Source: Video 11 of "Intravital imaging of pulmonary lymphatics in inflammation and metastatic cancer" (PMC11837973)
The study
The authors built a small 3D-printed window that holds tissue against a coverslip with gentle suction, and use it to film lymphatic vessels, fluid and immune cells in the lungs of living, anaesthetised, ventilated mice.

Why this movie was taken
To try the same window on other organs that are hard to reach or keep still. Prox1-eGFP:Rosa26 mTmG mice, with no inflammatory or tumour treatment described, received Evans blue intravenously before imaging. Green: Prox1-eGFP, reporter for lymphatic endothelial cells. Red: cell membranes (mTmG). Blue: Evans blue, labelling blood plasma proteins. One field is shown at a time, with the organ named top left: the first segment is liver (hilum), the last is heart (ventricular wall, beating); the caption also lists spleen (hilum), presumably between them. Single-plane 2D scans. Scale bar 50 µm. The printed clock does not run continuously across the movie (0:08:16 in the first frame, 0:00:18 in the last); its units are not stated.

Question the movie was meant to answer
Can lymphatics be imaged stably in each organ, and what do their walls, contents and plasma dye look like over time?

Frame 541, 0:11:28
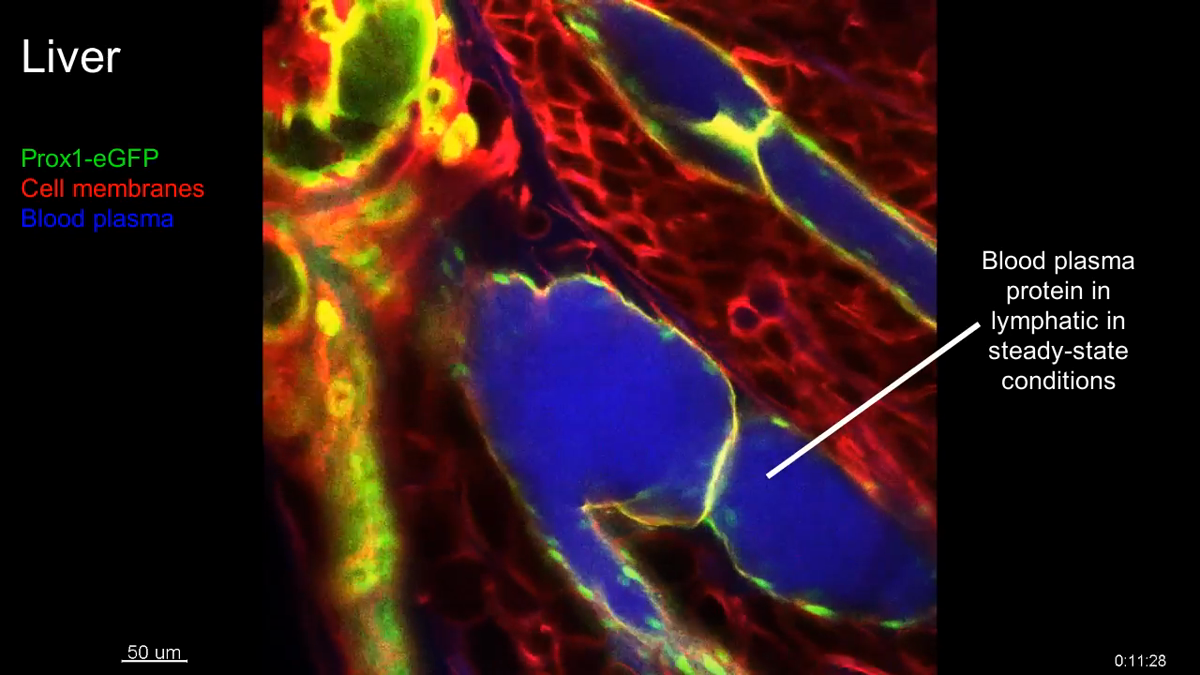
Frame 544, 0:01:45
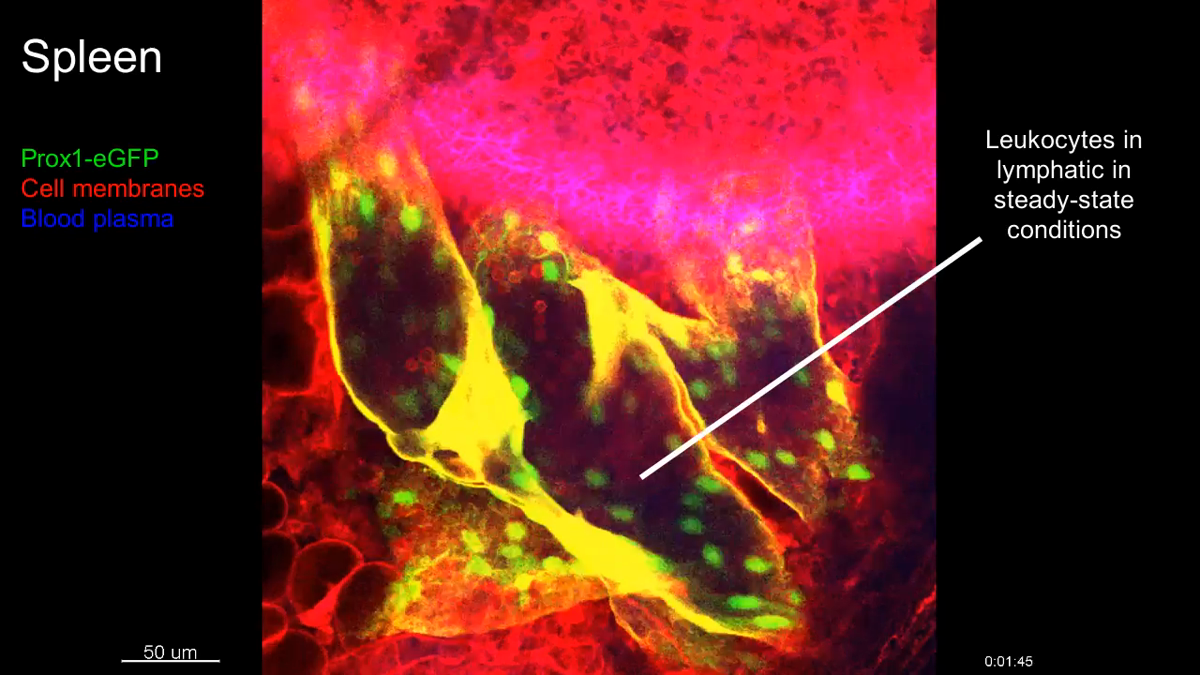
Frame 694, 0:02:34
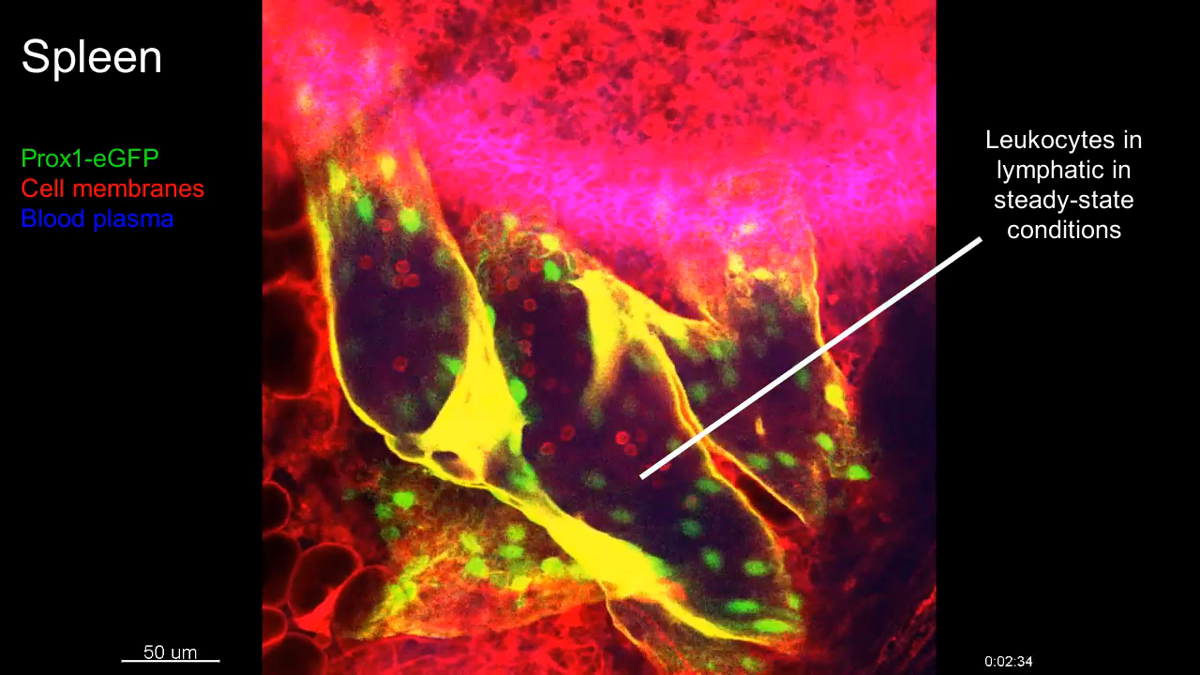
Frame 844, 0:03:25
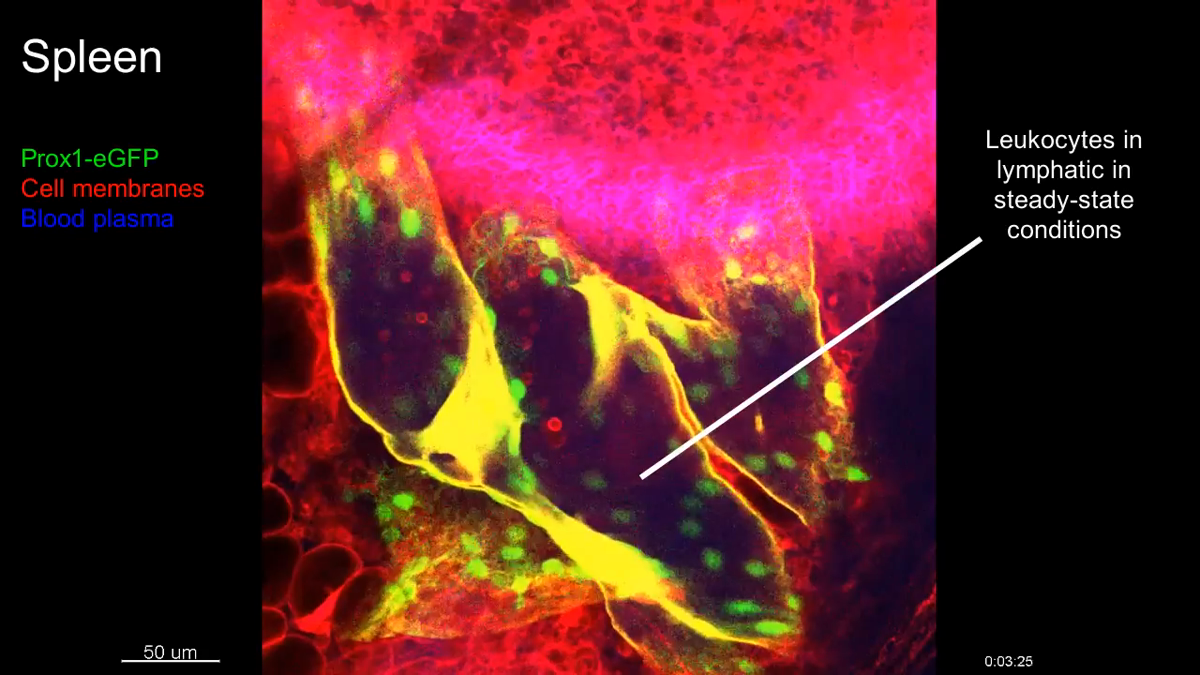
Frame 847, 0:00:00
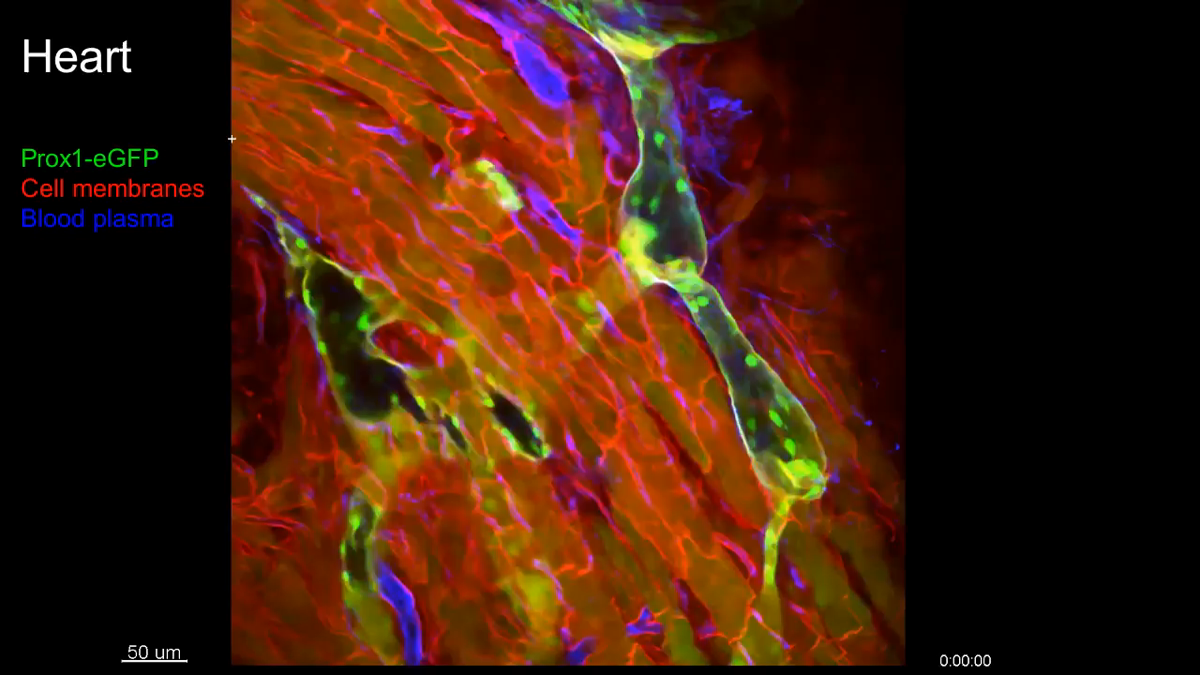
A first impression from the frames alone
Leukocytes travel toward the spleen in a hilar lymphatic expected to drain away from it. Seen (earlier notes): every trackable cell in this vessel moves toward the splenic end, none reverses, and walls stay still. Established: splenic lymph should leave the organ. Inference: the vessel may loop along the hilum, carry lymph from adjacent fat or another organ past the spleen, or run backward because window suction or position changed the pressure. True entry of lymph-borne leukocytes into the spleen would be the most surprising reading, and this plane cannot support it alone.

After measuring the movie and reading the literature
Cells flow toward spleen in a looping lymphatic
In one lymph vessel beside one mouse spleen, all 17 cells tracked during the slower half of the clip drifted toward the spleen's edge, but where they came from and went is out of view, and the looping course and wall that carries on along the spleen suggest ordinary lymph passing by, with no sign of cells entering the organ.

What could not be tested comes first: source and destination of this vessel are out of view, no cell was followed through the valve-like structure, and passage along the splenic surface could not be demonstrated because red is saturated there.

The first reader's observation holds in one vessel of one movie. In the slower second half, 17 of 17 tracks inside the lumen ran toward the spleen; the reversed movie gave 0 forward and 14 backward. Some tracks may be fragments of the same cell. At the strictest threshold it was 13 of 14 with one static, and a few single steps went back. One backward track from a looser box proved to be jitter at a side wall. In the fast first half, cells cannot be followed singly, but bulk motion was spleenward in 10 of 10 windows over the whole clip: about 6 um/s at first, 21 at the peak, 2.6 at the end. Walls barely moved.

Geometry probably explains it. Nuclei and walls of the vessel continue about 75 um past the apparent end, and Figure S5B shows another hilar lymphatic lying parallel to the capsule. Cells in the neighbouring middle segment bend toward a bright structure, and cells in the left vessel first appear on its other side. From its shape, and because valve commissures extend downstream (PMC10915029), I infer a valve pointing with the flow.

Evidence for one continuous channel is mixed. Segment speeds agree from image 20 on (rho 0.85) but not significantly over the whole clip (rho 0.57, p 0.08), since the left vessel flows early while the middle one shows almost no motion. Events on the two sides of the structure correlate only just above chance (0.35 against 0.31), and whole-segment counts do not. A second inflow is possible.

Ordinary antegrade flow in a winding hilar collector is therefore the best guess, at about 70%. Backward flow caused by suction or flipping the organ stays at about 17%; the cause was not manipulated. Entry into spleen gets about 3%: no cell was seen entering pulp.

The paper describes leukocytes draining from the spleen; I found no flow direction there. This one vessel does not itself show outflow, a small caveat and not a contradiction. What is new is only the measured direction and speed. A 3-D stack past both ends would decide it.

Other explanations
1) Backward flow from suction or flipping the organ (about 17%). For: organ flipped, window by suction; flow falls about eightfold in the last minute, so conditions were not steady; valve state unseen. Against: inferred valve direction, no reversal, no wall change. 2) True lymph-borne entry into spleen (about 3%). For: in this plane the vessel meets the margin, and cells are lost there. Against: vessel wall continues past the margin; no cell was followed into pulp; established anatomy gives spleen efferent lymphatics only. 3) Tracking artefact or time aliasing (about 2%). For: fast images are ambiguous cell by cell. Against: late steps of 5-14 px are small relative to cell spacing, and the time-reversed control flips. 4) Blood vessel (about 1%). Against: Prox1-eGFP wall, low Evans blue, sparse round cells. 5) Undetermined, including a second inflow that does not pass the inferred valve (about 7%).

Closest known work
Nearest: PMC11837973 (passages and S5 opened): same movie; reports abundant lymphocyte-like cells in splenic hilar lymphatics and calls them draining. New here is only the measured direction and speed in one vessel, and that outflow from spleen is not itself visible in it. PMC10113473 (passages opened): cites earlier demonstrations of deep efferent lymphatics in mouse spleen; no flow measured in the passages read. PMC10915029 (passages opened): commissures extend downstream; not spleen. PMC13721799, PMC7758159, PMC8452004, PMC5174098, PMC10634949 (keyword reads): nothing on direction of flow in splenic lymphatics. Ten searches listed no report of lymph-borne entry into spleen; the search covers titles and abstracts only.

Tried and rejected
Triplet displacement voting: too noisy (left 334 up/120 down, shuffled null about 116/122; middle 192/152 against null 97/97). Right and lower vessels: no usable streaks, direction unknown, not evidence of stasis. Middle-versus-left counts: no correlation at lags 0-15. Transit across the inferred valve: event correlation barely above null, no single cell followed. Motion past the splenic margin: the same measure finds lumen flow (r 0.35 and 0.70) but gives only 0.13 and no late motion past the margin; red saturation there makes this negative uninformative. Valve opening: none seen in nine images, saturated. Lung movies gave no flow calibration for en-face valves. A check gave no output; rerun as a check.

